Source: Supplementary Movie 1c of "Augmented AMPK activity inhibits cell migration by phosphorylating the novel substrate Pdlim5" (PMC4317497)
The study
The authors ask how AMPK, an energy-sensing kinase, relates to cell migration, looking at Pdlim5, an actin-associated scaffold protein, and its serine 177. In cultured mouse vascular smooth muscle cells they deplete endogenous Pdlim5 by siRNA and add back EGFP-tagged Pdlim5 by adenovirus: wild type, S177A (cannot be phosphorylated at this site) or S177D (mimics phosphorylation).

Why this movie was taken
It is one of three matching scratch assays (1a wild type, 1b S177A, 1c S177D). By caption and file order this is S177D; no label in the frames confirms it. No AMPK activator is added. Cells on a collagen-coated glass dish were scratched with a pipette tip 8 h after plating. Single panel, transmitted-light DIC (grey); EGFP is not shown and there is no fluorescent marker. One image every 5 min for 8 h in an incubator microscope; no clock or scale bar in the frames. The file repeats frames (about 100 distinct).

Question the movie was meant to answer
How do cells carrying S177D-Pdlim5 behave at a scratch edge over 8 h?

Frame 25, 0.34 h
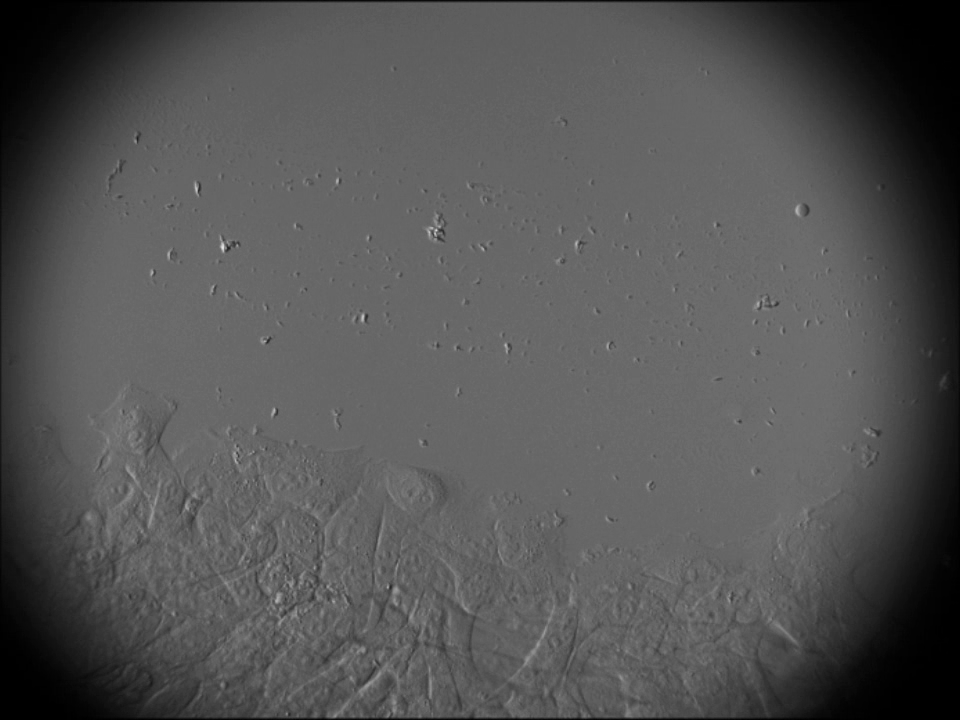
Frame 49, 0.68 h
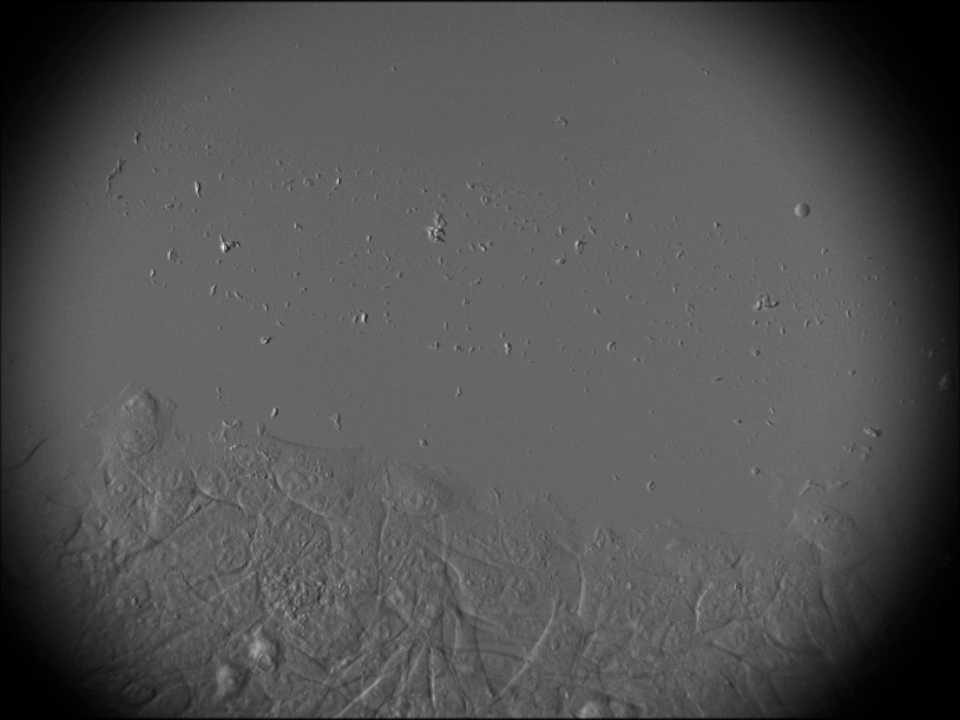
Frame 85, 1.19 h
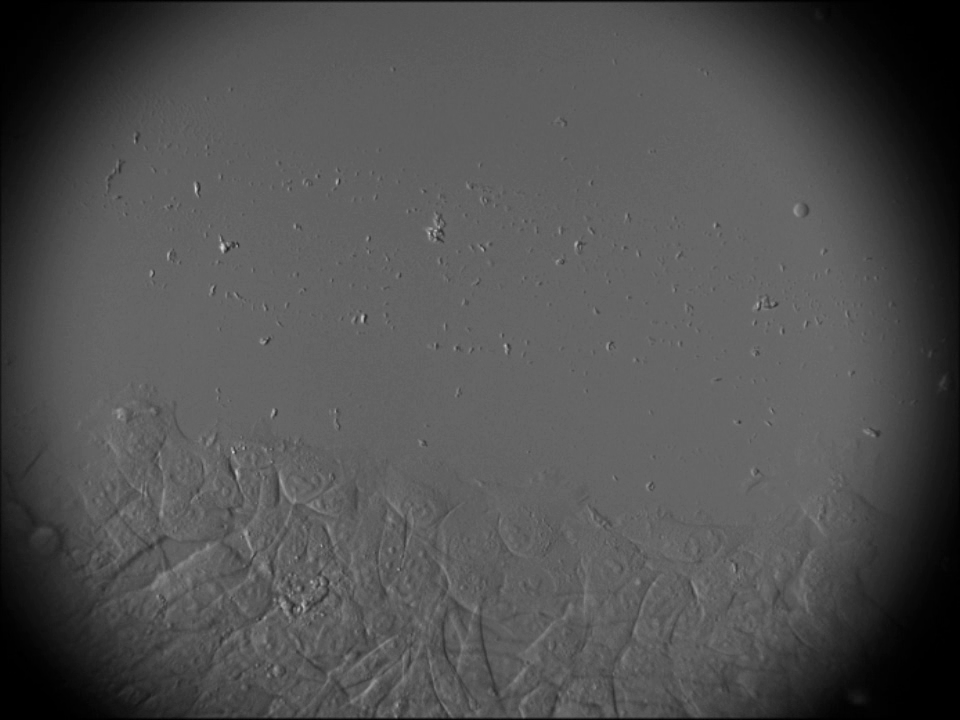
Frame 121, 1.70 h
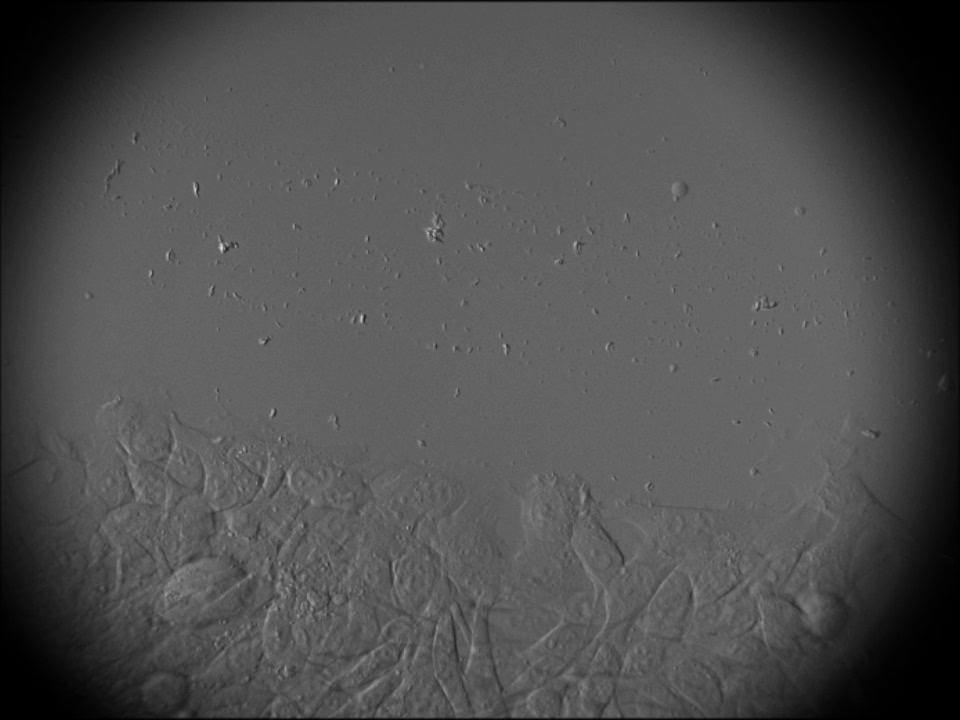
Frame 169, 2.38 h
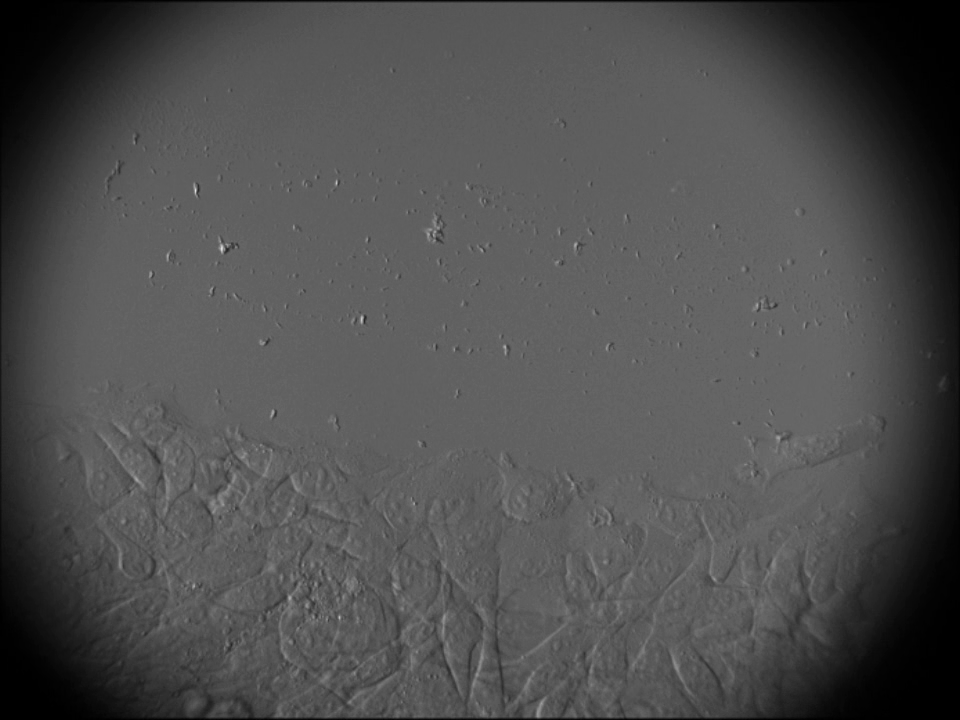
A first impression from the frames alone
One very large cell probably divides into three daughters that all re-adhere. Seen: a broad, flat cell draws in its border (about 1.0-1.4 h), domes up, is lobed at 1.82 h, and is three elongated bodies meeting at one point at 2.06 h. These have largely blended into the sheet by 2.28 h. Established: three-way cleavage usually reflects a multipolar spindle, often in cells with extra centrosomes or tetraploid DNA, and cultured smooth muscle cells are often polyploid. Inference: the cell's unusually large area before rounding fits a polyploid mother, and re-spreading argues against blebbing death. Re-adhesion of all three is notable because such daughters often inherit unbalanced chromosomes. The movie does not link this to S177D.

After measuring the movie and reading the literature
A giant cell probably divides into three
In a sheet of p53-lacking mouse artery muscle cells, one unusually broad cell appears to split at once into three large, similar-sized bodies that all flatten back into the sheet, although a neighbour briefly rounding beside a normal division is not excluded.

Chromatin, centrosomes and membranes are unlabelled, so the decisive test, counting nuclei and poles in the mother, cannot be run. What follows concerns one event.

A broad, flat follower cell draws in its edges, rises into a low dome, becomes three-lobed and separates into three rounded bodies, all of which flatten into the sheet. With interpolated copies removed, the 5-min images show one closed outline at frames 120-125, three lobes at 126-131, three bodies at 132-143 and three tapered cells meeting at one junction at 144-161. No re-fusion was seen to about frame 208; later identities are uncertain.

The outline covers about 4,900 px2. Each of the three bodies measures 1,010-1,450 px2, against 1,020-1,520 px2 for four rounded ordinary mothers and 450-750 px2 for five ordinary daughters (hand ellipses, approximate). Large bodies fit a polyploid mother, but DNA was not imaged and the dome was flatter than ordinary mothers.

The measurements against a single mother concern the third lobe. An oval with nucleolus-like texture sits there until frame 113, only 10-15 min before cleavage; a border-like line separates it from the dome at frames 72-95; and a nucleus is back there by frame 155. Texture tracking did not settle it. The vesicles at the junction were present before cleavage, so they do not mark a midbody. I therefore give tripolar division about 70%, and a two-way division beside a briefly rounded neighbour about 22%. Shared outline, timing, size and junction favour the former.

None of four other movies opened shows an equally clear case. Unresolved multi-lobed clusters occur in three, including both wild-type movies, and some may be blebbing. There is no reliable division count, so nothing supports an effect of S177D.

The source paper measures migration and does not discuss division in the text searched or in Fig. 3; other figures and the supplement pages were not viewed as images. Its Methods name a line from a p53-knockout mouse. The nearest paper opened, PMC3208627, shows that p53 loss raises multipolar mitosis in tetraploid mouse cells, to 38% in p53-null fibroblasts. That makes this plausible background behaviour; the cause here is inferred, not tested. What remains new is only one probable, unlabelled example in a smooth muscle line.

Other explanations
1) Two-plus-one: one cell divides in two while a touching neighbour rounds and re-spreads (about 22%). For: nucleus-like oval until f113, border-like line at f72-95, nucleus in the same place by f155. Against: single closed outline at f125-131, shared timing of rounding and flattening, similar sizes, one junction; it needs large cells and a neighbour that rounds only about 15 min. The large outline is not independent evidence, because under this rival it contains both cells. 2) Binucleate or recently fused mother, a variant of the best explanation: two ovals of similar texture at f78-84, but a dark line runs between them; cannot be separated without label. 3) Three-lobed cleavage with later re-fusion (about 5%): none seen to f208, later abscission cannot be judged. 4) Death or blebbing (under 3%): smooth bodies that all flatten; the blebbing division in 1a f107-131 looks different. 5) Repeated or spliced frames: excluded.

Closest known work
Nearest opened paper: PMC3208627 (Yi et al. 2011, searched passages read). Live imaging of tetraploid human and mouse cells; p53 mutation or loss raises multipolar mitosis 2-33-fold; 38% in p53-null tetraploid MEFs, lowered by inhibiting RhoA/ROCK. Same: p53-null mouse cells, multipolar division seen live. Differs: tetraploidy induced by cytochalasin B, fibroblasts, centrosomes stained. Left as new: only one unlabelled probable example in a p53-null smooth muscle line at a scratch. Not opened, abstract openings only: PMC3248137 (p53 and tetraploid mouse fibroblasts), PMC2289843 (DNA distribution after multipolar mitosis), PMC3382600 (multi-daughter division under confinement), PMC6721694 (heat, polyploid cancer cells). One search for Pdlim5 and division gave no link.

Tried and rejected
Automatic blob detection could not count mitoses: too sensitive or mixing dying cells with mitoses, so there is no division rate in any movie. Threshold segmentation failed on DIC shading. Texture tracking of the suspected neighbour nucleus was inconclusive: correlation fell to 0.4 at f113-119 and the best match jumped at f125-131, while comparison cells also varied. Other clusters: 1b f499-517, most like two neighbouring two-way divisions, and 1b f493-517 right, two-way; 1b f386-392, two-way beside another cell, and 1a f107-167, blebbing, unresolved. The junction vesicles were dropped as midbody evidence because they predate cleavage.

